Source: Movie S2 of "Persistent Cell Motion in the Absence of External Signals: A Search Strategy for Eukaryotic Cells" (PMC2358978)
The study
The authors place single, well-separated amoebae of Dictyostelium discoideum (strain AX4) on food-free agar, follow them for 8 to 10 h, and compare their speed, direction and turning with several models of random motion. A second slime mold, Polysphondylium pallidum, is also studied.

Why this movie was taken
It is a short example of the raw recordings and of the tracking. Vegetative cells, washed free of bacteria, were plated on 2% agar at about 1 cell per square cm, so that they could not sense each other. There is no fluorescent marker and no chemical gradient is applied. Left panel: phase contrast, 10x objective. Right panel: computer tracking of the same cell, with its outline in white and its centroid positions as dots. Frames are 10 s apart; the clip covers 20 min. There is no scale bar or printed clock; cells are about 15 µm in diameter.

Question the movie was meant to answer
How does a single isolated amoeba move over a surface when there is no external signal, and what path does its centroid follow?

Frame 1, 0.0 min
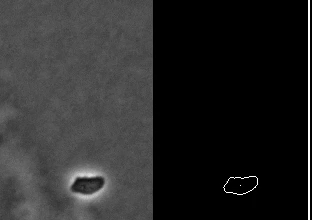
A single vegetative Dictyostelium amoeba sits on food-free agar, with no neighbour in view and no applied gradient, so whatever direction it takes must come largely from its own machinery. From other work, that machinery is an excitable cortex: Ras activity arises spontaneously in patches of membrane and recruits PI3K (PMC6432713), and branched actin nucleated by Arp2/3 pushes out a pseudopod while a contractile actin-myosin II cortex hinders new pseudopods elsewhere (PMC7465517); myosin II is also thought to help pull the back off the substrate. In the wild this crawling finds bacteria; here the food has been washed away, and starvation has only begun to push the cell toward its developmental programme. The experiment asks whether the cell's unguided path is a plain random walk or carries memory from one pseudopod and turn to the next.

At this moment the amoeba is already elongated, about twice as long as wide, with blunt ends and no distinct pseudopod, so its shape does not say which end is the front. A faint bright band already meets the cell from one long side, and similar bands lie nearby. They are probably old tracks, so the cell had probably been crawling before the recording and now lies across its earlier line of travel. The tracker has logged only one centroid position, so there is no measured path yet.

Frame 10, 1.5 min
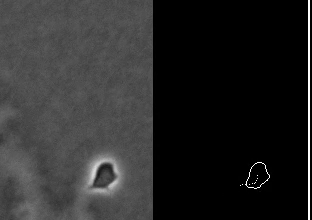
The amoeba has chosen a front and then turned it sharply left with no external cue. The end that was ambiguous at the start now declares itself: one end bulges to the cell's left side while the opposite end narrows and draws in, so the body shortens into a wedge by about 0.7 min. From 1.0 min the bulge extends as a blunt pseudopod, and the long axis swings nearly 90°. The centroid path bends with it, covering roughly three-quarters of a cell diameter.

The new front grew from the flank of the existing leading end, so the cell probably redirected an active actin patch rather than starting one elsewhere. Thin points trailing at the rear by 1.3 min look like membrane still stuck to the agar while myosin II pulls the back in. Small bumps on the right flank may be failed pseudopods or just retraction wrinkles. One turn cannot yet show whether turning has memory.

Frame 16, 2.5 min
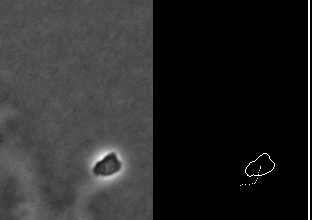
The amoeba finishes pulling in its old rear, then begins spreading in two directions at once, so its single front is becoming less certain. The trailing points withdraw and the rear edge follows, leaving a compact, almost square cell by 2.0 min; this fits detachment from the agar and myosin II-driven contraction, though neither is visible directly. The small right-flank bumps have also smoothed away, so they did not become a lasting pseudopod at that stage.

From 2.4 min the cell lengthens obliquely across its line of travel. A blunt point pushes forward and to the right, a smaller lobe widens the left flank, and the leading edge between them flattens, then dips slightly. Two actin-rich regions may be competing, or the left lobe may simply be cytoplasm displaced by the contracting rear.

The centroid still advances about 0.4 of a cell diameter, holding within about 10° of the heading set by the earlier turn. Shape is therefore changing faster than heading, and no second turn is yet established.

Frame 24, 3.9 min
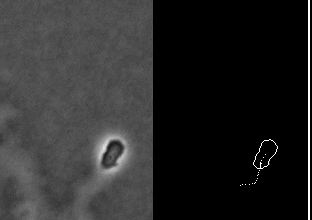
The amoeba splits its front, keeps one branch and drops the others, so a contested direction ends close to the old heading. By 3.0 min one pseudopod points forward and another to the right, while the left lobe thins into a tail. The lobe's tip creeps outward by about 0.2 of a cell diameter as it narrows, so the cell is briefly pulled three ways, and this lobe was probably a weak third pseudopod before it became the rear.

The body stretches through 3.4 min while the centroid barely moves, as expected when its ends extend against one another. By 3.7 min the tail and the right branch have both gone, and the cell is a smooth rod led by the forward branch, whose tip has advanced steadily throughout. The centroid then advances quickly, only about 15° right of its earlier line. Myosin II contraction probably drove the tail's release; the winning pseudopod may have outcompeted its rivals for shared actin regulators or through membrane tension.

A small spike on the right rear flank at 3.9 min may be a remnant of the lost branch. Splitting an existing front, then choosing a branch, could preserve direction, but one case does not establish it.

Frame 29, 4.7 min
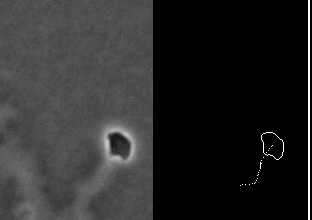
The amoeba spreads its winning branch into a broad front while reeling in its rear, turning from a rod into a wide, crescent-like cell. The front widens toward the cell's right from 4.0 to 4.4 min as the back tapers. By 4.5 min the rear edge is concave between two corners, and the left one then draws in. The right corner stays nearly in place as the body advances, so it is probably a lagging attachment rather than a pseudopod, with myosin II contraction pulling in the edge between. The spike at 3.9 min had almost gone about 10 s later and led nowhere.

At 4.7 min a small point sharpens at the left front, perhaps a new actin burst, perhaps a corner left by the reshaping.

The centroid advances steadily, almost half a cell diameter, without the earlier stall. Its heading bends a further 10 to 15° right as the front widens on that side. It now lies about 25° right of the line before the split, so the branch choice and the broadening together preserved direction only roughly. The wide shape leaves more than one possible next front.

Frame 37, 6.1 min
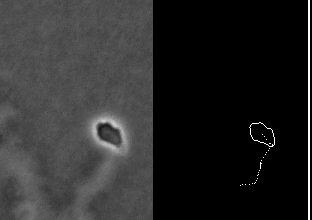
The amoeba turns left again, because the small point on its left front becomes the new leading pseudopod. This favours the actin-burst reading of that point over a leftover corner. From 4.9 to 5.4 min it extends as a blunt lobe while the right rear corner draws out into a narrow tail, stretching the cell into a bent rod. The tail's tip first creeps outward by about 0.15 of a cell diameter, then holds its place from 5.0 to 5.5 min. The hold fits an attachment gripping the agar, although the outward creep means a weak, brief protrusion there cannot be excluded. Small bumps on the right flank disappear by 5.5 min without becoming a rival front.

The centroid hardly advances during the stretch, then moves quickly once the tail is pulled in between 5.5 and 5.9 min. As at 3.4 to 3.7 min, extension comes first and the body catches up on release, probably through myosin II contraction.

The heading swings about 80° left, with the new front again arising from part of the old one. The clear turns so far run left, slightly right, left. Alternation is possible, but three turns cannot establish it.

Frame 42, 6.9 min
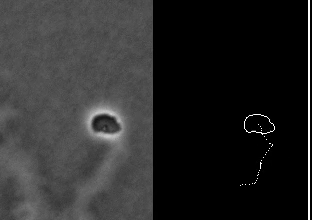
The amoeba bends back to the right while reeling in its rear, again broadening from an elongated cell into a wide, low dome. From 6.1 to 6.4 min the back shortens and a small point and corner appear on the left flank; both are smooth again by 6.6 min, so neither became a pseudopod. The front advances as a broad arc rather than a discrete lobe, which fits actin polymerisation spread along the whole edge while myosin II contraction draws up the rear.

The right corner sharpens at 6.6 to 6.7 min, then stays put as the body moves on. It may be a brief protrusion, but is more likely a lagging attachment, like the one at 4.5 min.

The centroid advances steadily, about a third of a cell length, without a stall. Its heading shifts roughly 25° right, though the last step leans left, where the margin is expanding. The turns still alternate, but this one is shallow and may already be reversing.

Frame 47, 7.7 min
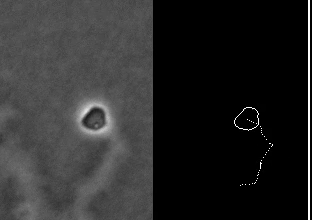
The amoeba turns left for a third time, pulling in its right side while its left margin advances. The right corner withdraws by 7.1 min and leaves no lobe, which supports the lagging-attachment reading. The flank behind it then follows, and the low dome becomes a compact, rounded cell by 7.4 min. Myosin II contraction probably drives this shortening. Because the left margin really gains ground, the turn is more than a shift in shape caused by retraction.

From 7.6 min the front divides again: a blunt lobe rises along the older heading, while a broader one points left, with the edge between them briefly indented. These may be two competing actin patches, and neither has won yet.

The centroid advances steadily, almost half a cell diameter, at roughly 50° left of its recent heading. So the turns still alternate, though the right turns have been shallow. The small bright body near the rear is probably a vacuole, possibly contractile; no discharge is evident.

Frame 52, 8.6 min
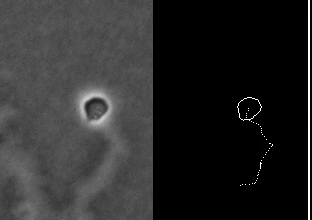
The amoeba settles its split front in favour of the branch along the older heading and turns the left branch into a tail, so it swings back to the right. The left lobe's tip creeps outward and rearward until 8.1 min while it narrows, so it was probably a real, brief pseudopod before it lost to its rival. The winning branch meanwhile rounds up and advances. The tail then shortens quickly between 8.2 and 8.4 min, probably through myosin II contraction and release from the agar. By 8.6 min the cell is compact, with a broad front and a short, narrow rear.

The centroid advances nearly half a cell diameter, with its largest steps around the tail's release. It turns roughly 70° right, so right turns are not always shallow, as the last note implied, and the third left turn was only a short detour. Alternation continues, here through a choice between two existing branches, as at 3.0 to 3.7 min. The small bright body near the rear fades, but a change in focus or cell thickness could explain that as well as vacuole discharge.

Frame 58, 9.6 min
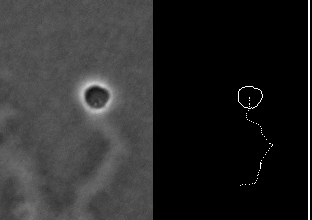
The amoeba runs almost straight without a new front split, advancing by small, steady shape changes instead of a long stretch and sudden release. The narrow left rear corner, the remnant of the last tail, sharpens at 8.7 min and is absorbed by 8.9 min, probably through myosin II contraction. The front meanwhile bulges forward and slightly right, making the cell egg-shaped by 9.1 to 9.2 min; this fits a single actin-rich front, with no visible rival. The cell then rounds up, and by 9.6 min it is broader than long, with a blunt corner on its right. That corner may be an early pseudopod or only lateral spreading.

The centroid covers nearly half a cell diameter without a stall, keeping within about 10° of its recent heading. The left-right alternation therefore pauses here, although the right corner could still start a turn.

The small bright body near the rear is still visible, so its earlier fading did not mark a lasting loss; a vacuole refilling cannot be excluded.

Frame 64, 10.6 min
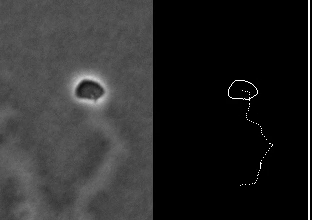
The amoeba ends its straight run with a fourth left turn, after widening on both flanks and then abandoning the right one. The right corner edges outward into a point by 10.1 to 10.3 min, so it was probably a small, real pseudopod, but it led nowhere: it blunts by 10.4 min and the right side then draws in. The left margin advances steadily throughout, first balancing the right side and then becoming the front. Two actin-rich regions may have competed, with myosin II probably retracting the loser.

A tiny point appears at the rear by 10.1 min and stays in place on the agar while the body slides left past it, as expected of a lagging attachment.

The centroid slows as the cell widens, then turns about 75° left and speeds up as the right side retracts. Because the last clear turn was to the right, alternation resumes across the straight run. This hints at memory, but the turns are too few to test it.

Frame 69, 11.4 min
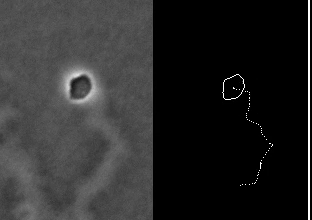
The amoeba follows its left turn for about a third of a cell diameter, then slows as its shortened body begins extending sideways. Most of the early centroid shift comes from the old right side drawing in quickly until about 11.1 min, probably through myosin II contraction. The left-facing front gains much less ground and has almost stopped by 11.3 to 11.4 min. The tiny rear point vanishes by 10.8 min, which fits the lagging-attachment reading.

Meanwhile the margin on the cell's right bulges outward, while its left front corner sharpens, leaving a flattened, slightly uneven edge between them by 11.4 min. These may be two competing actin-rich regions, but the left corner barely advances and could be an attachment or simply a reshaped edge.

The last centroid step leans right, toward the margin still gaining ground. A right turn would continue the alternation, but one small step does not establish it. The bright body near the rear dims at the end; vacuole discharge or a focus change could explain that.

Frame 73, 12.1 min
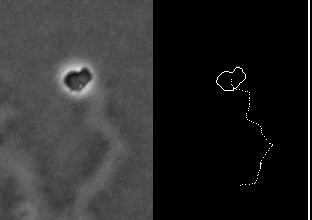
The amoeba completes its right turn, then splits the new front into two lobes. The right margin that was bulging at 11.4 min becomes the leading side, while the sharp left corner blunts by 11.6 min and is drawn into the narrowing rear. That corner was therefore not a lasting rival pseudopod. By 11.8 min the cell is a wedge with a broad, flat front. The front's two ends then advance faster than its middle, leaving a clear cleft by 12.1 min between a broad left lobe and a narrower, knob-like right one. This fits two separate actin-rich regions with weaker protrusion between them; neither has won.

The rear tip hardly moves until about 11.8 min, then draws in quickly, probably as it loses its grip and myosin II contracts it. The front advances throughout, so protrusion carries the centroid first and retraction adds to it late, together moving it about a third of a cell diameter. Its heading swings roughly 70° right, so the alternation continues. The bright body near the rear reappears, so its dimming at 11.4 min gives little support for vacuole discharge.

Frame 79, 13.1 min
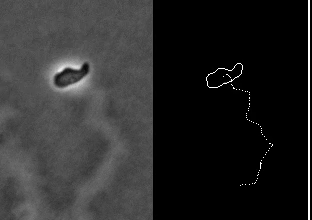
The amoeba's split front is being settled in favour of the left lobe, turning the cell left again. Both lobes first extend: the left one pushes steadily sideways while the right one lengthens forward until about 12.9 min, deepening the cleft. The rear meanwhile draws up between them, probably through myosin II contraction, so the cell stretches into a bent rod. The right lobe's real forward growth fits an active pseudopod rather than a passive corner. By 13.1 min it has narrowed and its tip has slipped back slightly, while the left end is blunt and still advancing, so the loser is probably becoming the tail, as the left branch did at about 8.1 min.

A small point on the right rear flank at 12.4 to 12.6 min disappears by 12.8 min, without starting a rival front.

The centroid gains about a third of a cell diameter, first obliquely forward, then almost directly left as the right lobe thins. This continues the left-right alternation, again through a choice between branches of one front, although the right lobe has not yet withdrawn.

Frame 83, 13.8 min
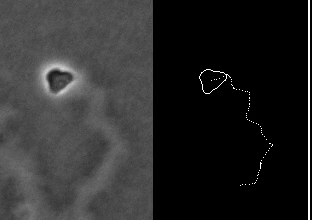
The amoeba completes its left turn by abandoning the right lobe, which becomes the rear as predicted. Most of the lobe collapses into the body within about 10 s (13.1 to 13.3 min), and the blunt remnant is drawn in more slowly. Such rapid loss fits a pseudopod that had little grip on the agar and was pulled in by cortical tension, probably with help from myosin II.

The rear gains nearly three times as much ground as the front, so retraction supplies much of the centroid's advance of about half a cell diameter. The largest step coincides with the lobe's collapse. The left turn peaks there, at roughly 100° from the heading at 12.1 min, and the centroid then bends back about 20° to the right by 13.8 min.

From 13.6 min the rod becomes a triangle as its front widens at both ends, with a nearly flat edge between them. The left front corner extends farther than the right and may be a new pseudopod; both may be competing actin patches. If the left one wins, the cell would turn left again, but neither has won yet.

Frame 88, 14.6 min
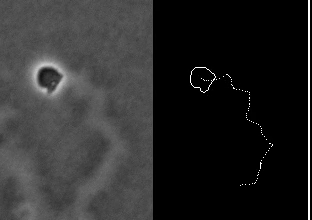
The amoeba lets its left front corner grow briefly, then favours the middle and right of its front, so the left turn suggested in the last note does not happen. The trailing rear corner draws in quickly until about 14.1 min, probably through myosin II contraction. Meanwhile the left corner lengthens slightly into a blunt lobe, supporting a real but weak pseudopod. It stalls by 14.3 min and shortens by 14.6 min to a small knob, set off by a notch from the broad front, which keeps advancing. This fits a dominant actin-rich front depriving a rival of support, though weak grip on the agar could also explain the lobe's loss.

The rear margin then almost stops and sharpens into a point by 14.6 min, probably a lagging attachment.

The centroid advances about 0.4 of a cell diameter, slowing near 14.3 min, then veers 35 to 40° right as the left lobe retracts. Added to the small bend after 13.3 min, this makes about 60° to the right since the left turn peaked, so the cell is again turning against its last turn. Part of that shift is only the lobe being pulled in.

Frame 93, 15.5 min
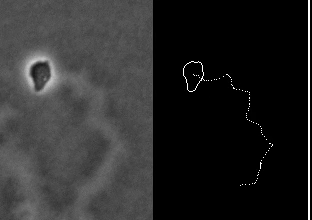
The amoeba stretches across its line of travel, so the right turn under way in the last note stalls and its direction is open again. The abandoned left knob thins and is gone by 15.0 min. The rear point holds until then, but is absorbed by 15.3 min as the rear edge draws in, consistent with a lagging attachment released by myosin II contraction.

The right margin meanwhile bulges outward until about 15.1 min, then stalls as a blunt end with small corners. From 15.1 min a second lobe edges outward at the left front, close to the lost knob. By 15.5 min a dent in the leading edge sets this narrowing lobe off from the broad right end. Both ends may be actin-driven and competing. The lobe's shape suggests it may become the tail, but its tip has not retracted.

The centroid gains nearly 0.4 of a cell diameter, first obliquely right, then about 25° back to the left, nearly along the older heading, and slows as the two ends pull apart. A turn that partly undoes itself adds little support for alternation.

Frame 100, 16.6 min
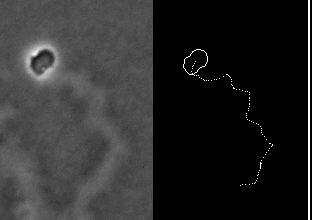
The amoeba settles the contest in favour of its right end and turns the left lobe into a tail, so the hesitant right turn becomes a strong one. The lobe thins to a stalk by 15.8 min while its tip barely moves, then is drawn into the body by 16.1 min. This supports its predicted fate and fits a gripping tail freed from the agar, probably by myosin II contraction.

The old front meanwhile sharpens into a corner that gains a little ground, stalls by 16.1 min and then recedes slightly. From 16.1 min the corner at the right rear of the old heading swells into a broad, rounded lobe, set off by a notch from the old front. Actin-driven protrusion has probably shifted there, at the expense of the old front.

The centroid advances about half a cell diameter and swings roughly 100° right, first with tail retraction, then with the new lobe. Counted with the earlier weak right turn, this continues the alternation; counted separately, it breaks it.

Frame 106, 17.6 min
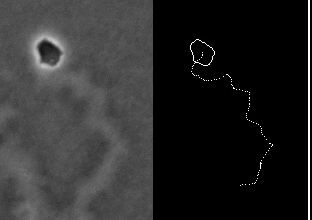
The amoeba makes the new lobe its front and demotes the old one to a rear corner, confirming the right turn before it begins bending back left. By 17.0 min the notch between the two has filled and the cell is a triangle led by the new lobe. The old front draws in quickly until about 17.3 min, then stays nearly fixed as a small corner on the left rear, probably a lagging attachment. The rear gains nearly twice as much ground as the front, so actin-driven protrusion leads the way but retraction, probably by myosin II, supplies more of the movement.

From 17.3 min the leading tip creeps forward and left while the right flank edges outward. By 17.6 min both are corners with a flattened edge between them, perhaps two competing actin patches.

The centroid covers nearly half a cell diameter, first veering roughly 20° further right, then swinging about 60° left. This could resume the alternation, but the right corner could still win.

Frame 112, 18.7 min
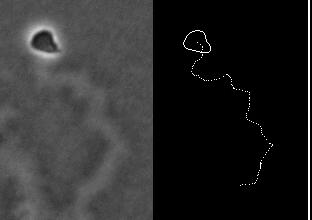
The amoeba turns further left because the left corner of its front wins and the right corner becomes the tail, so the possible right turn raised in the last note does not happen. The old-front remnant on the left rear is absorbed by 18.0 min, leaving an oblong cell stretched between the two rivals. The left end advances steadily and broadens into a round dome, consistent with sustained actin-driven protrusion. The right tip creeps slightly outward until about 18.3 min while it narrows, so it was either a weak pseudopod or a gripping end drawn out by the front. It becomes a knobbed tail by 18.5 min, then shortens sharply by 18.7 min, leaving a small spike; myosin II contraction and release from the agar probably drive this.

The centroid first takes short, nearly straight steps, then swings about 50° left in two longer ones as the tail is pulled in. It gains nearly half a cell diameter. Counted with the preceding left bend, this is one roughly 100° turn opposing the strong right turn, so alternation resumes; counted separately, it is two lefts in a row.

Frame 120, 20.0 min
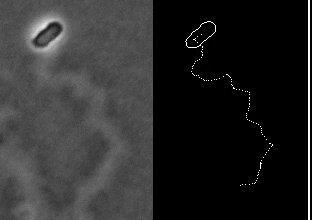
The amoeba makes a strong right turn by stretching between two opposing ends and turning the left one into its rear. The last tail's spike is absorbed by about 18.8 min. The right flank then extends steadily into a blunt lobe, consistent with sustained actin assembly there. The left end creeps outward until about 19.7 min before drawing in sharply, so it was a weak pseudopod or a stretched, gripping end. Small spikes on the old front and left rear at 19.3 to 19.5 min disappear by 19.8 min, leaving a smooth rod.

The centroid slows almost to a halt during the stretch, then turns roughly 100° right and speeds up as the left end shortens, probably through myosin II contraction. This again opposes the preceding left turn.

Over 20 min the amoeba travels about ten cell diameters, or roughly 0.5 a minute, and ends about six from its start. Other work finds that successive split pseudopods alternate sides about three times as often as they repeat (PMC2668753). This zigzag around a persistent course fits such memory, but one short path cannot exclude a persistent random walk without turn memory.

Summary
The amoeba steers itself by repeatedly reshaping one front. It widens or splits the front, keeps one branch and pulls in the rest. From other work, spontaneous Ras activity recruits PI3K (PMC6432713), and branched actin pushes pseudopods out while the contractile myosin II cortex hinders them elsewhere (PMC7465517); none of these was labelled here. After an ambiguous start, the cell chooses a front and turns left by 1.5 min. It splits and resolves that front by 3.7 min, then turns left again by 6.1 min. Shallower bends follow, with a left detour and a return right by 8.6 min, then a nearly straight run to 9.6 min. It then turns left by 10.6, right by 12.1 and left by about 13.3 min. A long, stepwise right turn begins after 13.3 min, hesitates near 15.5 min and becomes strong by 16.6 min, followed by a left turn by 18.7 min and a right turn by 20.0 min. Losing branches were often absorbed or became the tail, and the centroid often stalled during stretching and sped up as the tail shortened.

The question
This movie answers partly. With no applied gradient, the amoeba crawled persistently but not straight. Its centroid followed a zigzag of short runs joined by bends, covering about ten cell diameters and ending about six from its start. The completed path at 20.0 min shows this best. New fronts usually arose from part of the old one (3.0–3.7, 12.1–13.3 and 15.5–16.6 min), as expected if direction is remembered. Turn memory is less clear: merging successive same-side bends makes any path appear to alternate. Compared at fixed intervals, successive turns opposed each other only modestly more often than they matched (about 10 to 7 at 60 s, 8 to 4 at 80 s), and not at 30 to 40 s. Asymmetric retraction also shifts the centroid. Other work on many pseudopods does find left-right alternation (PMC2668753), but one cell over 20 min cannot separate it from a persistent random walk.

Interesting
1. The amoeba leaves a faint, lasting track along its path, about 0.6 of a cell diameter wide. A band already reaches the cell at 0.0 min, and the new track, visible behind it within a few minutes, hardly fades to 20.0 min. The cell in Movie S1 leaves one too. It could be deposited material, a liquid film or deformed agar; randomly moving Dictyostelium can leave retraction fibres and migrasomes on glass (PMC12887596). I am sure of the track, not of its nature. Membrane or glycoprotein staining and surface-profile imaging could identify it; observing cells that meet tracks would test for guidance.

2. Losing front branches can become gripping tails (about 8.1 and 15.8 min), yet the right lobe collapsed within about 10 s at 13.1–13.3 min. Adhesion may decide a losing branch's fate. I am confident of the fates, less so of the cause. Interference reflection imaging with actin and myosin II reporters, or adhesion mutants, could test it.

3. Bursts of centroid speed accompany shortening of the cell (for example 3.4–3.7 and 5.5–5.9 min). Its steps are about twice as large while it shortens as while it lengthens, and Movie S1 shows the same. Rear release may set the rhythm of steps and turns. I am confident of the link, only moderately of the cause, because the centroid also moves whenever shape changes. Traction-force microscopy and myosin II-null cells could test this.

